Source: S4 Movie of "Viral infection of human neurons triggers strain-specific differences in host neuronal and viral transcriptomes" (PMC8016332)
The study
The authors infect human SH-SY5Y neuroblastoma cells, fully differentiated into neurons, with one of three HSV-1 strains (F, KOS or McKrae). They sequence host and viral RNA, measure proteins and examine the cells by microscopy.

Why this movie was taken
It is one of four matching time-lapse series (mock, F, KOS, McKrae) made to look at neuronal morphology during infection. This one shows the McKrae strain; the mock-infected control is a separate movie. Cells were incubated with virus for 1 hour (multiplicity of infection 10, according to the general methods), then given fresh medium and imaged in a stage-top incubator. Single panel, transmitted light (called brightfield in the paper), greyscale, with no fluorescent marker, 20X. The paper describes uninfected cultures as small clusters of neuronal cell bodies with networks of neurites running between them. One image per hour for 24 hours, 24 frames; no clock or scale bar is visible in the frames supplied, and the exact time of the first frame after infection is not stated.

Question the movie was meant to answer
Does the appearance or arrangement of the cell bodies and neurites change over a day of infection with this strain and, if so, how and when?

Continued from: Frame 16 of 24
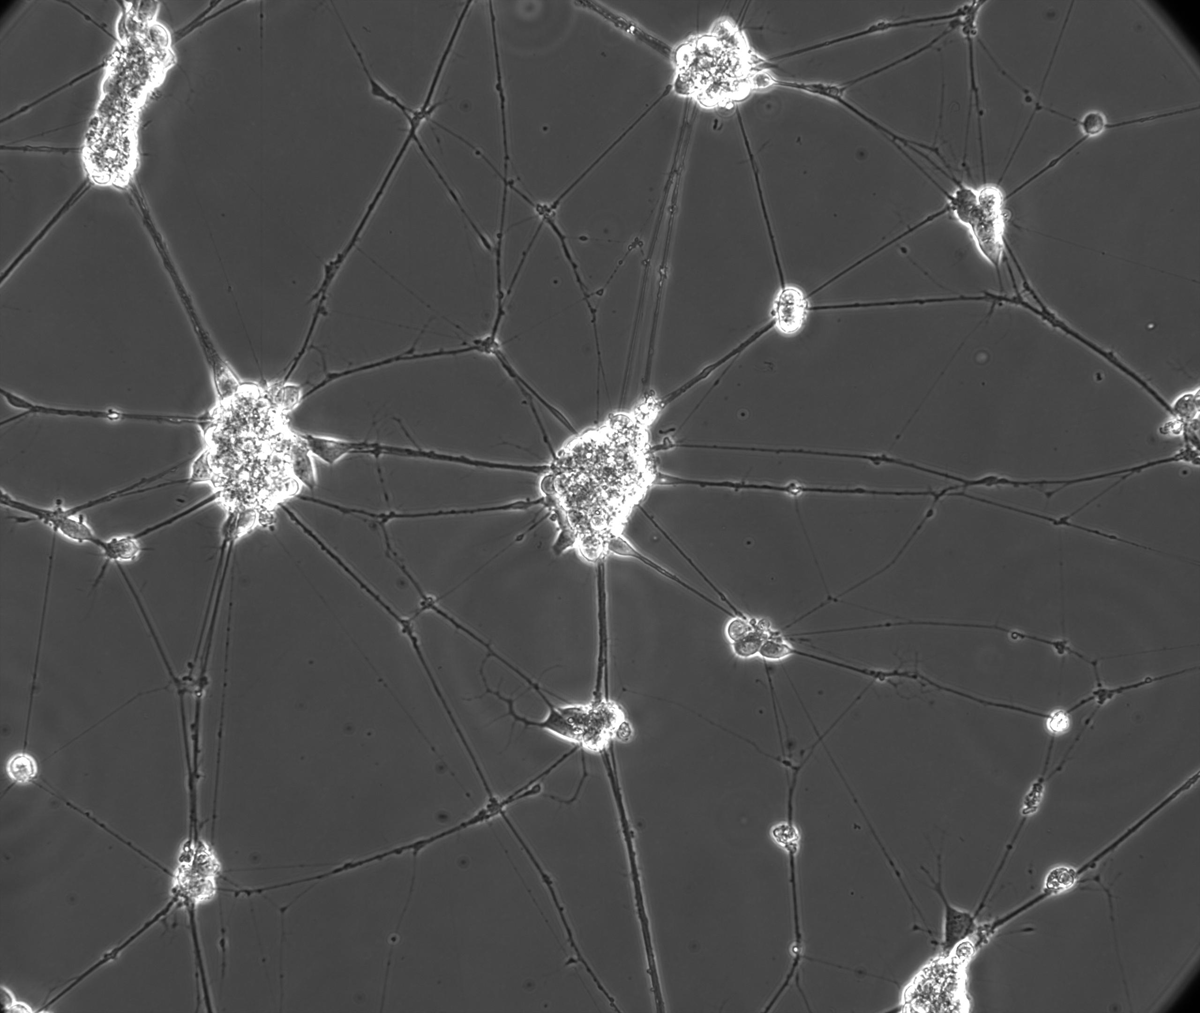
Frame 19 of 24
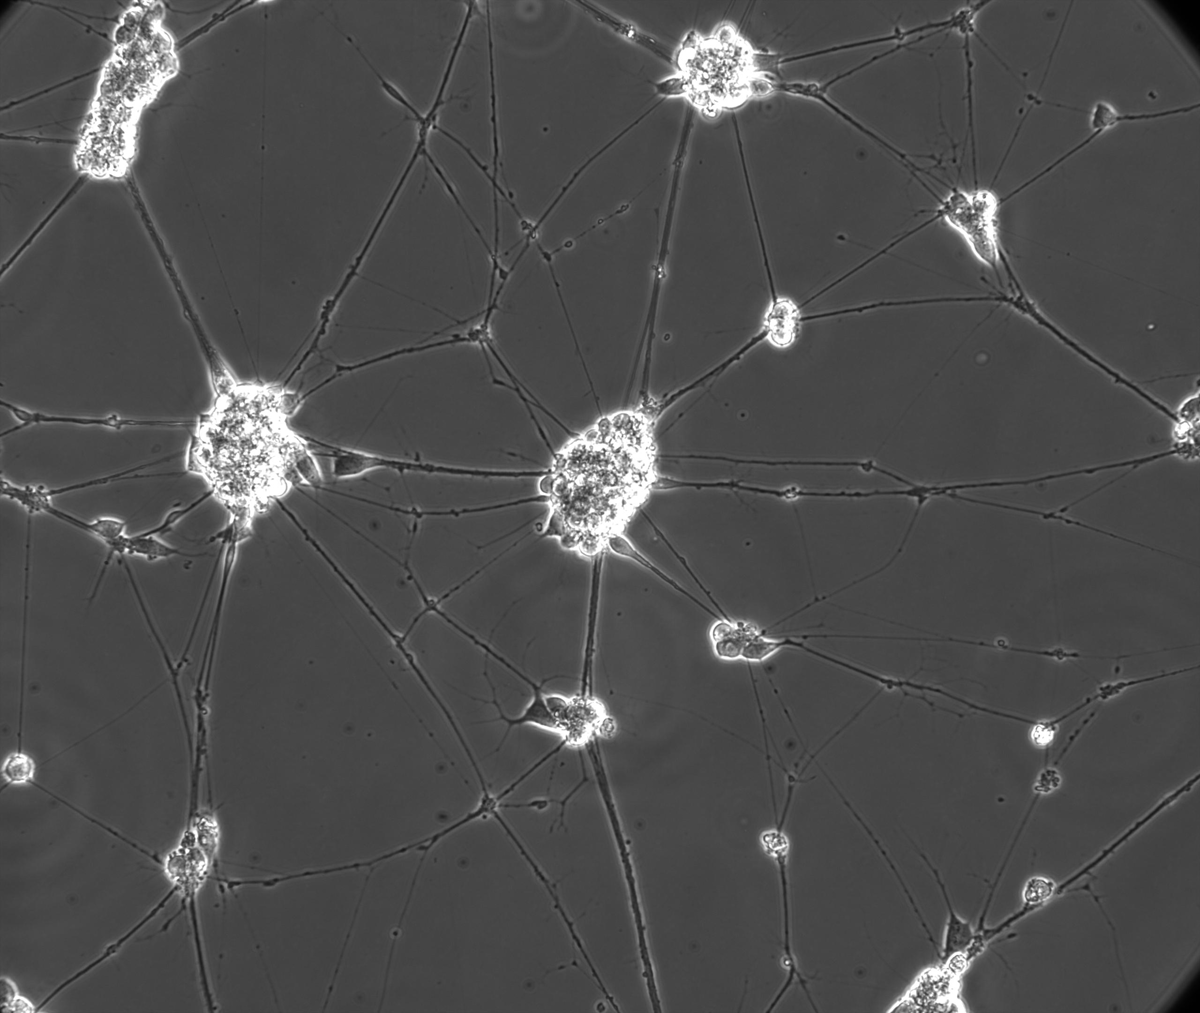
The neurons are still tightening the network, but more cells now leave the clusters or flatten along cables, so their migration machinery still works. A teardrop-shaped soma leaves the left cluster and moves hour by hour along the cable toward the central one, its tapered end leading. Left of that cluster, two somata slide inward and spread into angular shapes. The upper-right sphere flattens again in the last hour, so its rounding was reversible and my suggestion that it was detaching or dying is not supported.

The paired strands above the central cluster zip into one cable within the first hour, and the cluster itself draws in its upper stalk. An arched neurite to its right loses its link to a lower cable by the second hour and straightens, as expected when tension is released. One fine branch above becomes beaded, probably local pruning or degeneration, and a soma at lower right rounds and turns granular. Main cables persist, so any infection damage remains selective and its cause uncertain.

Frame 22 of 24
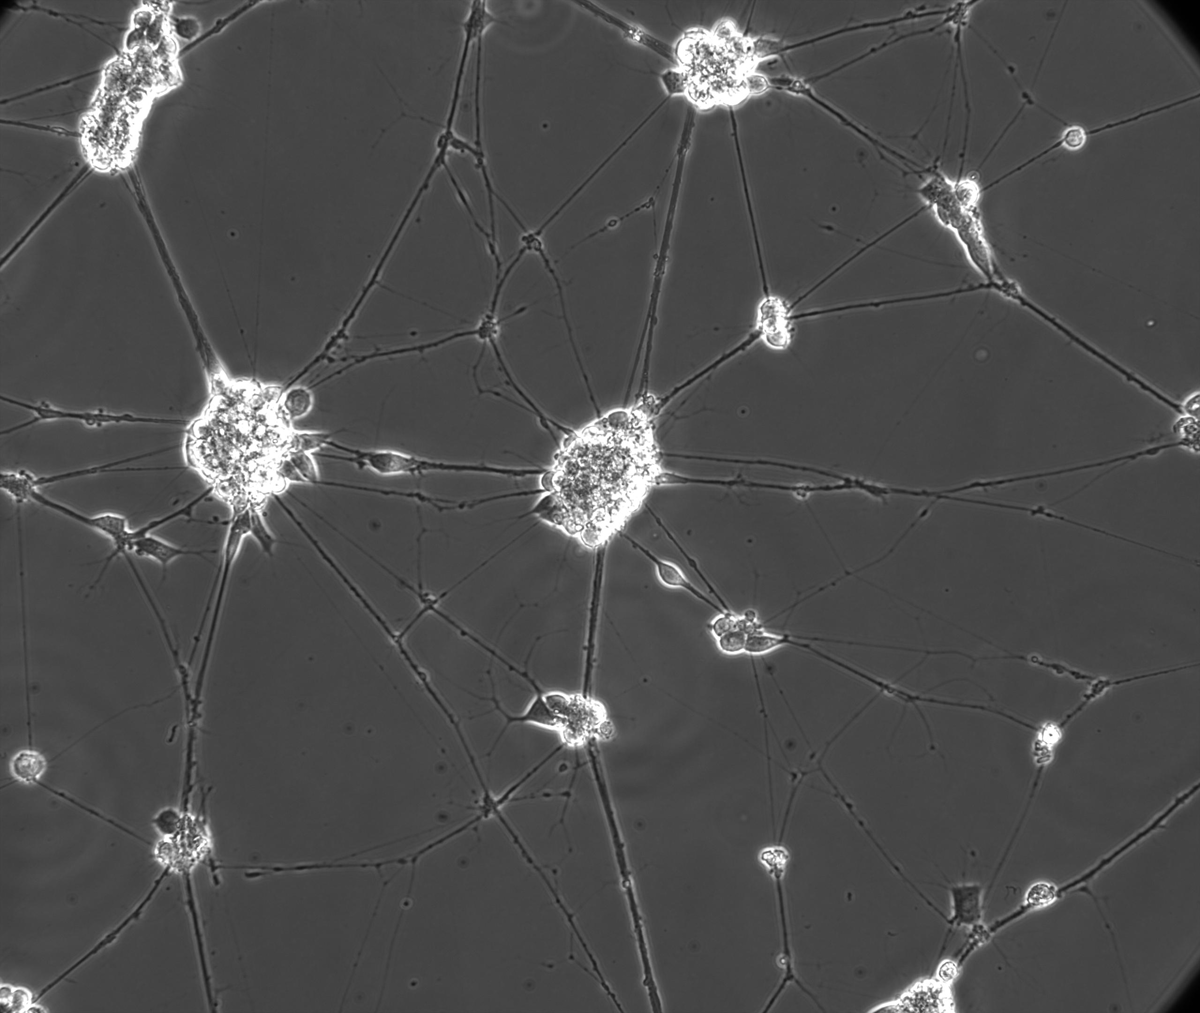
The neurons are still exchanging cells along the network, so traction and adhesion remain active late in the series. A teardrop-shaped soma at the lower edge of the central cluster pulls free by the second hour and glides as a spindle toward the small group beyond; the soma between the left and central clusters also advances. The granular cell at lower right joins its bright neighbour, while the upper-right cell keeps switching between flattened and spherical as it slides along its neurite, so rounding there is not a terminal state.

Tension is redistributed locally. Above the two clusters, a side neurite retracts into its branch point within the first hour; the strand joining that node to the neighbouring cable then shortens and thickens into a stubby bridge that draws the two cables together. Right of the central cluster, paired cables zip progressively toward the cluster. Fine curling branches sprout below another cable. The beaded branch holds for two hours, then its near half fades away from its branch point in the last, so this weak neurite is now being lost.

A soma bulging from the left cluster as a sphere may be emigrating or rounding from infection. Main cables persist, so network-wide degeneration remains unsupported.

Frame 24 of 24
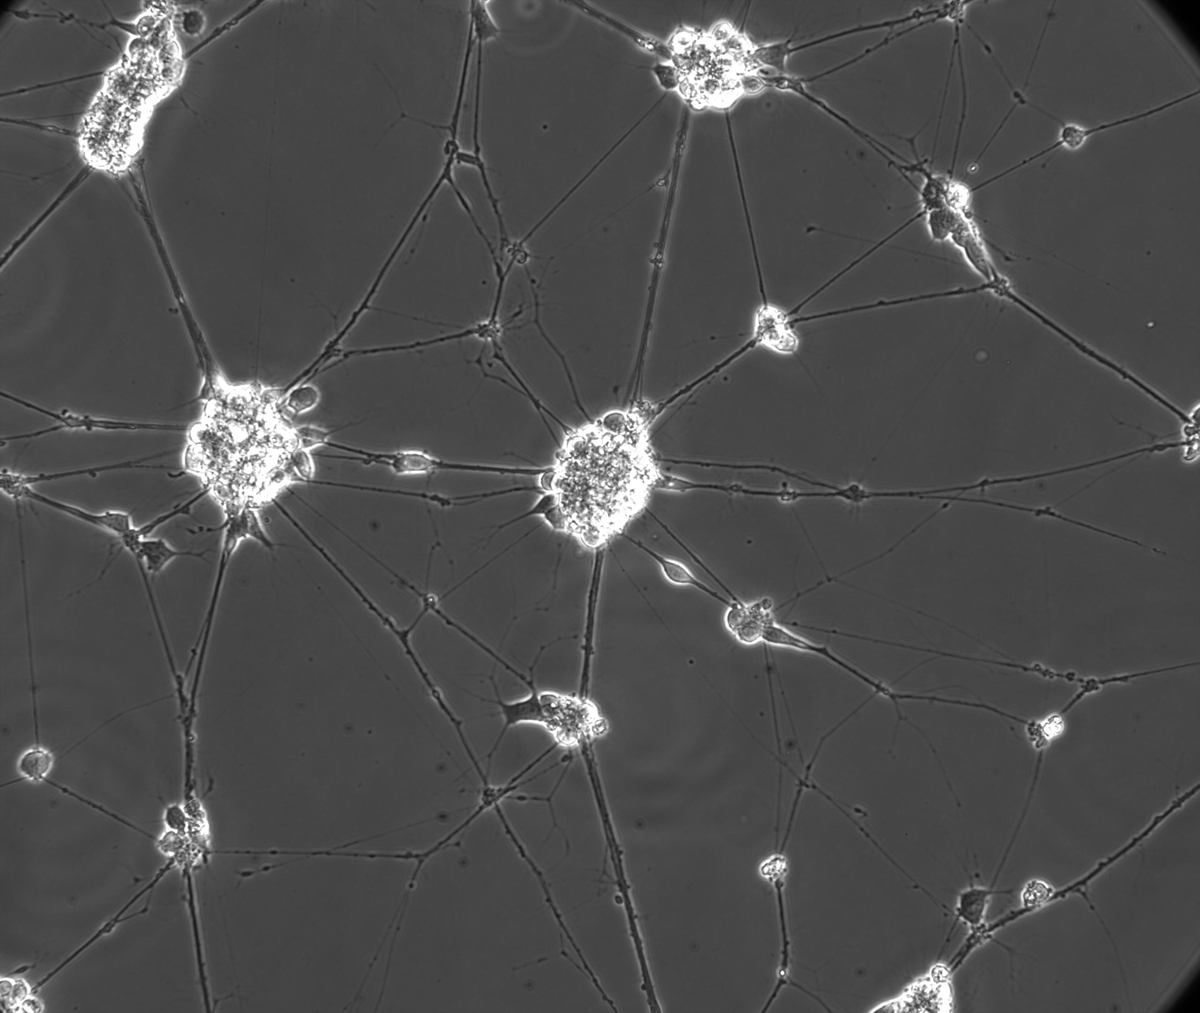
The neurons end the series still migrating and retensioning their network, rather than disassembling it. In the first hour a spindle-shaped soma starts to emerge from the central cluster onto its right-hand cable. In the small group below and to the right, one cell stretches out along a neurite while the others round up together. The sphere bulging from the left cluster elongates slightly, which favours emigration over terminal rounding.

Weak neurites are still being lost. What remains of the beaded branch above shrinks within the first hour, and by the second its beads are gone and only a very fine thread is left, so its beading did precede loss, probably by retraction onto the nearby cable. A wavy neurite from the small group pulls straight, probably because the group's shift loads it.

Over the day, then, spread clusters compacted early, fine branches thinned and cables bundled, while main connections and motility survived. Mock-treated neurons kept spread clusters and a dense mesh for a day, whereas the F and KOS series compacted as this one did, so infection most likely drove the change. Actin and adhesion are plausible routes but were not observed. Preserved motility does not rule out productive infection.

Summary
Differentiated SH-SY5Y neurons form a mechanical network: cell-body clusters pull on neurites anchored to the substrate and to other clusters, so shape reflects the balance of contraction, cohesion and adhesion. Times count from frame 1, whose time after infection is unknown.

At 0 h the clusters were broad, angular and joined by a dense, curving, branching mesh. By 3–5 h they had lost about a quarter to a third of their area and brightened, individual somata bulged from their edges, and many fine branches had gone, leaving straighter cables. From about 7 to 12 h, lobes and stalks merged into compact ovals while neighbouring neurites zipped together; cluster area reached its minimum, about half to two thirds of the start, at 9–11 h. Contraction plus weakened substrate grip probably drove this.

From about 10 h some cells also built new processes, and by 15–18 h marginal cells were flattening and somata were travelling along cables, with a slight regain of cluster area. At 23 h the two main clusters were round to oval, emigrating cells sat on cables between them, and most thick connections persisted, although visible neurite length had roughly halved.

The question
Yes, appearance and arrangement changed, mostly early. Cell bodies went from spread, angular clusters to rounded aggregates, with the largest change between frames 1 and 6 and completion by about frames 10–12. Neurites went from a fine mesh to fewer, straighter bundles over the same period, then thinned and zipped more slowly through frame 24. Frames 19 and 24 show cells leaving clusters, but no network-wide fragmentation, obvious mass lysis or clear syncytium.

The matching series make infection the likely cause. Mock-treated clusters stayed spread, did not shrink over the first 12 h and kept most of their neurite mesh throughout, while F and KOS cultures compacted and thinned as McKrae did. The McKrae field kept more neurite length than the F or KOS fields. Each condition is one field, so strain ranking needs replicates, and linking shape to virus in single cells needs an infection marker.

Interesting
1. Late outgrowth and emigration. A small cluster grew a forked arm after 10 h, which later shortened to a broad protrusion with fine branches, and somata travelled along cables. Mock neurons also extend processes and move, and some KOS cells flatten late, so this may be ordinary motility returning in uninfected or less infected cells; US3-driven projections, known for alphaherpesviruses (PMC13431605), are an alternative. The behaviour is clear; its cause is uncertain. Test with a reporter virus, live tracking and a US3-null mutant beside mock.

2. Selective neurite loss. Fine branches vanished while cables bundled, and one beaded branch persisted for hours before disappearing. In other axons, adhesion drives zippering and tension opposes it (PMC5478281), so bundles may survive because adhesion shares the load, while local degeneration or retraction removes weak neurites. I am confident of the selectivity, less so of the mechanism. Test with laser cutting, myosin II inhibition, and tubulin and calcium imaging.

3. Reversible rounding. The upper-right cell went from spindle at 12 h to sphere at 15 h, flattened at 18 h and was spherical again at 21 h, so rounding alone is a poor sign of death or terminal infection. I am fairly confident, since it stayed on the same neurite. Test with faster imaging, a viability dye and a viral-protein reporter.

